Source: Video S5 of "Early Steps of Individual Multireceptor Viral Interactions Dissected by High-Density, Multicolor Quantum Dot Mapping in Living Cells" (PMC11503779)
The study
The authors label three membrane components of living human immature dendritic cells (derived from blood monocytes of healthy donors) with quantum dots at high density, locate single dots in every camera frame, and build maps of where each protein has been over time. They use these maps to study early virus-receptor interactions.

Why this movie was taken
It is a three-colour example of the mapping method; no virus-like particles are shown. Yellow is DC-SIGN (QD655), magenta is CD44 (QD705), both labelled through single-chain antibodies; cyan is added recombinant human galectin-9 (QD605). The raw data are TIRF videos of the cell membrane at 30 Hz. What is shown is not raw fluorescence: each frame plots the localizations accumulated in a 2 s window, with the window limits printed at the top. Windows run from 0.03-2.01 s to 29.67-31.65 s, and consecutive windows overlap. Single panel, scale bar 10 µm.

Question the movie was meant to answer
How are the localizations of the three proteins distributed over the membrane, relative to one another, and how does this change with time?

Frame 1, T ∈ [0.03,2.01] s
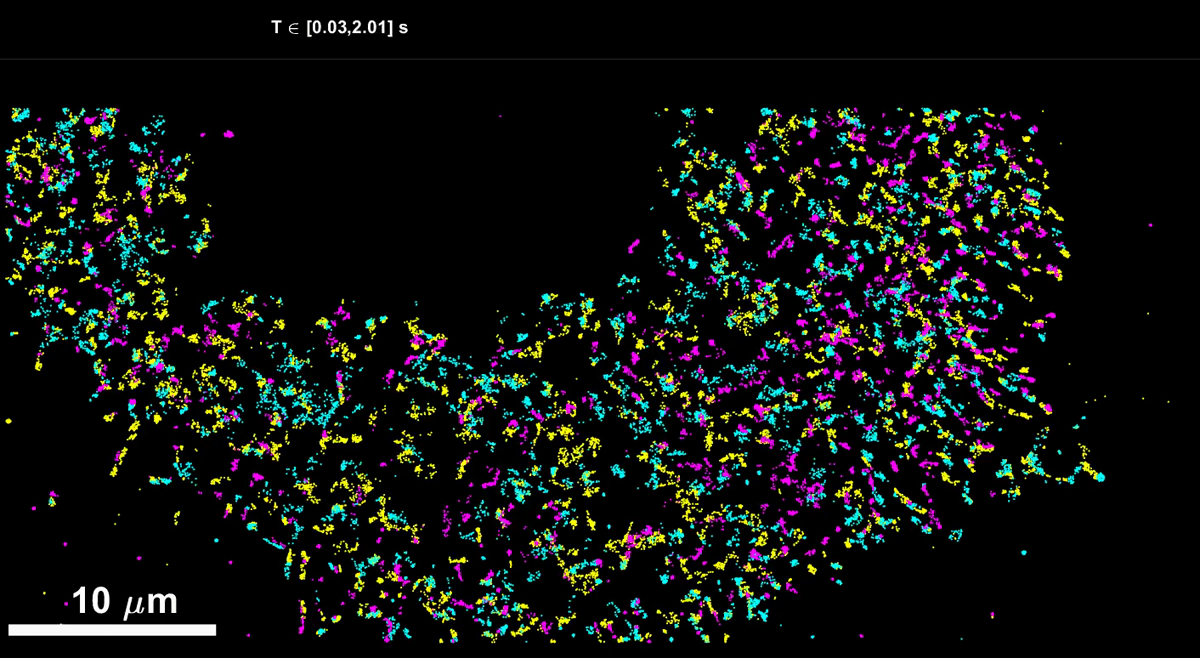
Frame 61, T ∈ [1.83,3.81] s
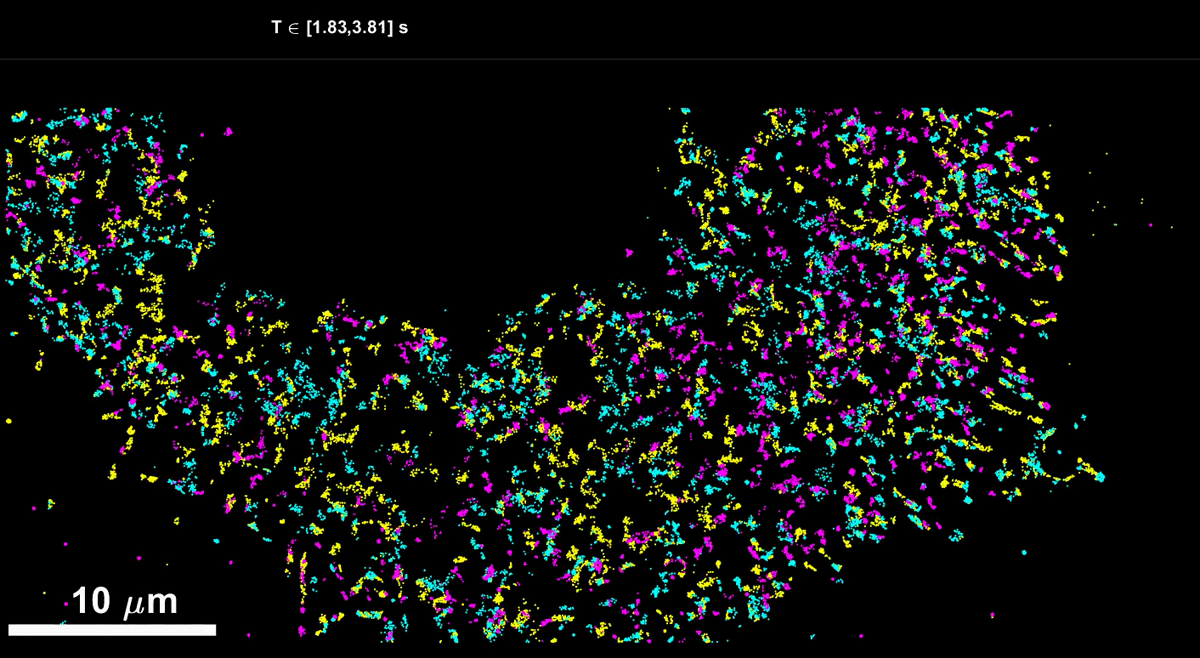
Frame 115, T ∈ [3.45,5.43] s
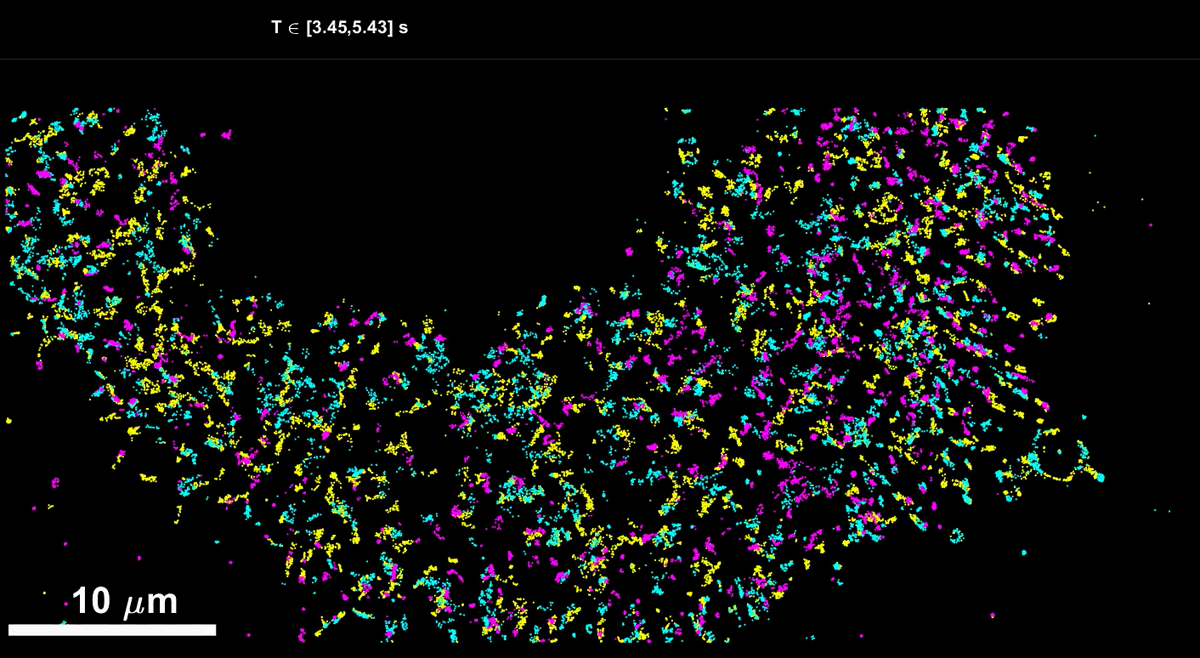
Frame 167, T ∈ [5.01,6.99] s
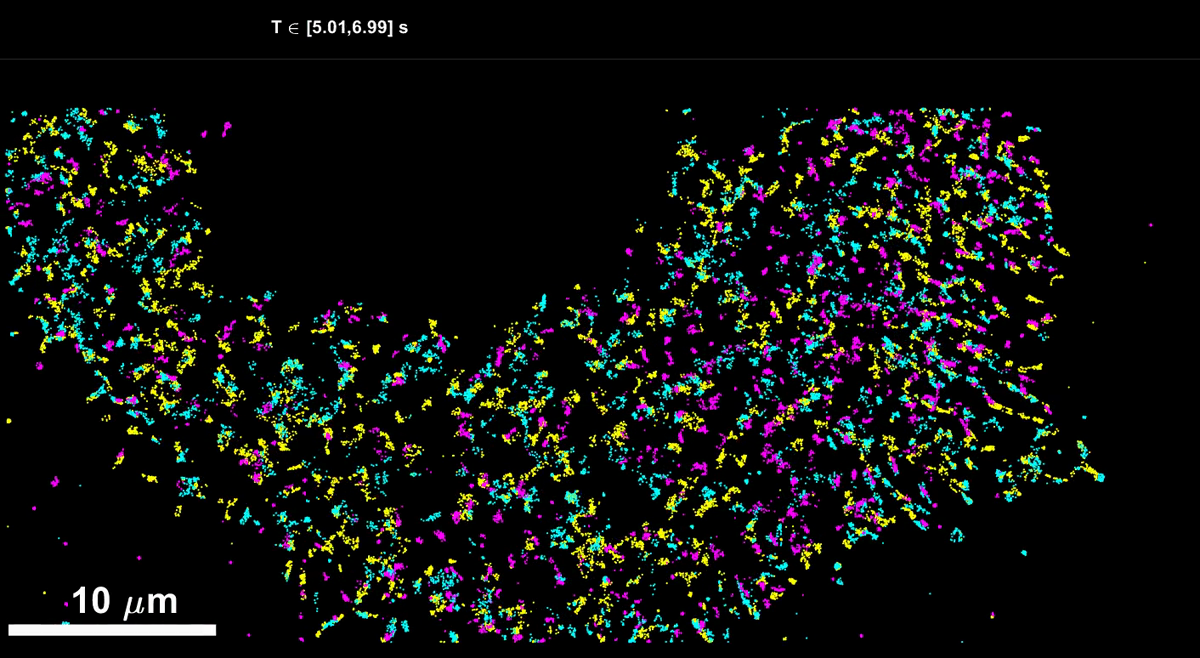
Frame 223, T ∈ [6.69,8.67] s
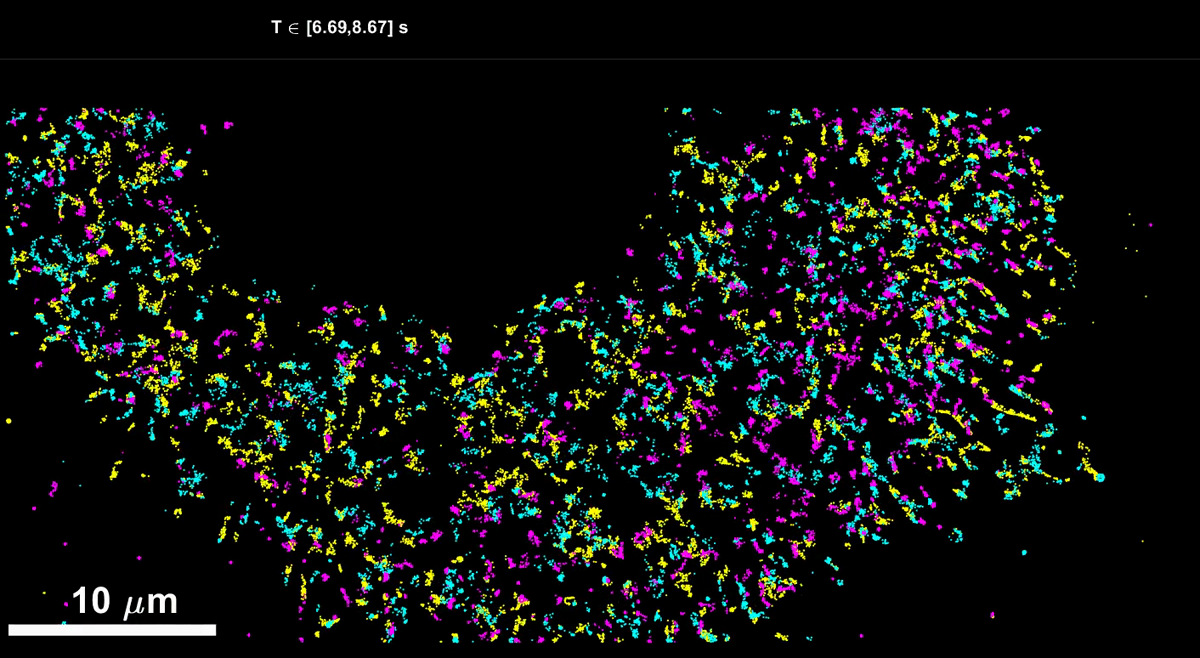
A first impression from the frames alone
A roughly 2 µm patch of ventral membrane whose core none of the three proteins enters for the whole movie. Seen: the core stays empty in every sampled window from 0.03-2.01 s to 29.67-31.65 s, including many that share no data, while DC-SIGN, galectin-9 and CD44 pass along its border and almost all other interior membrane is visited. Inference: exclusion of three unrelated molecules points to a physical cause. Candidates are membrane lifted out of the TIRF field, a ventral macropinocytic or endocytic cup, a tight adhesion that excludes bulky quantum dots, or a dense actin structure. Immature dendritic cells are known to form podosomes and to take up fluid constitutively, but nothing here identifies either.

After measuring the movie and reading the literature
A lasting circular gap in one cell's footprint
In one movie of one living dendritic cell, one sharp-edged, roughly 2 µm round spot shows none of three labelled surface molecules for 31 seconds, more than chance gaps in the same map would give, but the movie cannot say whether the membrane there is missing, lifted or blocked, or whether dots there simply went undetected.

Two things first. The test that would settle the cause, raw brightness at the spot, cannot be run: the raw movies show a different cell. And the finding is one void in one cell; the one other cell examined has no comparable one.

A living dendritic cell lies on glass with dots marking DC-SIGN, CD44 and galectin-9. As dots roam they paint the lower membrane. The first reader saw one patch that is never painted, and that is correct. Summing all frames gives a round void with an empty disc of 1.75 µm (2.15 µm equivalent diameter), 3.2 µm inside the edge. No channel enters its core in 15 of 15 near-independent windows, and it stays put to within 0.2 µm.

Gaps are expected when slow dots explore a surface, and this map has many: 18% of the interior is unvisited and 105 empty discs reach 0.4 µm. I kept each protein's own map and slid the three against one another. The largest void was typically 0.86 and at most 1.48 µm; 0 of 200 reached the real one. With DC-SIGN fixed and the others moved, 0 of 200 kept it. In each third of the movie it is the largest deep void. So the channels share it.

Some measurements weaken the case. No single channel makes the spot exceptional by size: DC-SIGN has a 1.76 µm gap elsewhere, and CD44 and galectin-9 have larger ones. Both are sparse around the void, so their absence says less than it seems. Against that, where DC-SIGN covers its surroundings as well as here, no gap as large occurs in 137 µm².

What the place is remains untested. The movie plots accepted localizations, not light. In the raw cell, the bright body gives almost no detections and bright blobs carry detection-free rings, so glare could blind the detector. More likely, by inference, the membrane is lifted beyond the evanescent field or absent. A podosome core fits poorly, being about 0.7 µm and clustered.

The other cell's largest gap was 0.46 µm at similar coverage, but in a tenth of the area, and 1.46 µm at a strict threshold: a weak control.

The paper does not mention the void in its text, or in Figures 1 to 5; sparse regions are discarded from its analysis. The nearest result opened is dopamine transporter avoiding flat membrane; a compact void shared by three labels is what is left. Raw frames of this cell would decide glare against darkness; membrane and actin markers the rest.

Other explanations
1) Detection failure over a bright or out-of-focus object: 28%. For: the raw cell's bright body gives almost no detections, and compact bright blobs carry detection-free rings. Against: those blobs were themselves detected at their centre; three spectral channels would all have to be blinded. Not excludable; needs raw frames. 2) Tight adhesion or dense actin that excludes dots on flat membrane: 14%. For: stationary and round. Against: dendritic-cell podosome cores are about 0.7 µm and usually in large clusters (PMC6113363); this is one isolated larger void. No actin or adhesion marker to test it. 3) Chance gap: about 5%. Against: 0/200, 0/60 and 0/200 nulls. For: DC-SIGN alone has another gap as large, CD44 and Gal-9 have larger ones, both are sparse here, and the spot was picked after looking. Dot-diffusion simulation not run: tracks are not recoverable from the rendered map. 4) Display mask or registration artefact: about 3%. The void edge differs between channels; the fixed centre excludes drift.

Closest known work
Nearest opened: PMC6872175, quantum-dot-labelled dopamine transporter lastingly avoiding flat membrane beside the glass, attributed to topography and curvature. Same: dots leave certain footprint zones unvisited. Differs: one protein, broad zones, other cell types, and the D2 receptor there was uniform. Left as new: one compact, round, 2 µm void shared by three labels on one dendritic cell. Also opened: PMC11503779 (source; void not described); PMC6113363 (podosome cores about 0.7 µm, clustered); PMC8185649 (transcellular holes in endothelial cells, a possible identity, no receptor maps); PMC10065798 (no match for the words searched). Abstracts only: PMC5490010 (transcellular tunnels), PMC7616836 (macropinocytic cups). My searches returned no such shared void, which does not show that none exists.

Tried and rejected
Registering Videos S1-S4 to the S5 map with flips and scalings: no match. First raw-movie detectors filled the background with noise and compression blocks; replaced by noise-scaled thresholds. Circling motion on the rim: none in angle-time plots, only brief visits and one immobile DC-SIGN dot near 305°. DC-SIGN rim enrichment (0.094 against 0.063): only the 93rd percentile of interior positions, and Gal-9 and CD44 are lower at the rim, so not claimed. "DC-SIGN alone proves the void": rejected, it has an equal gap elsewhere. Search on size-dependent access gave nothing relevant.

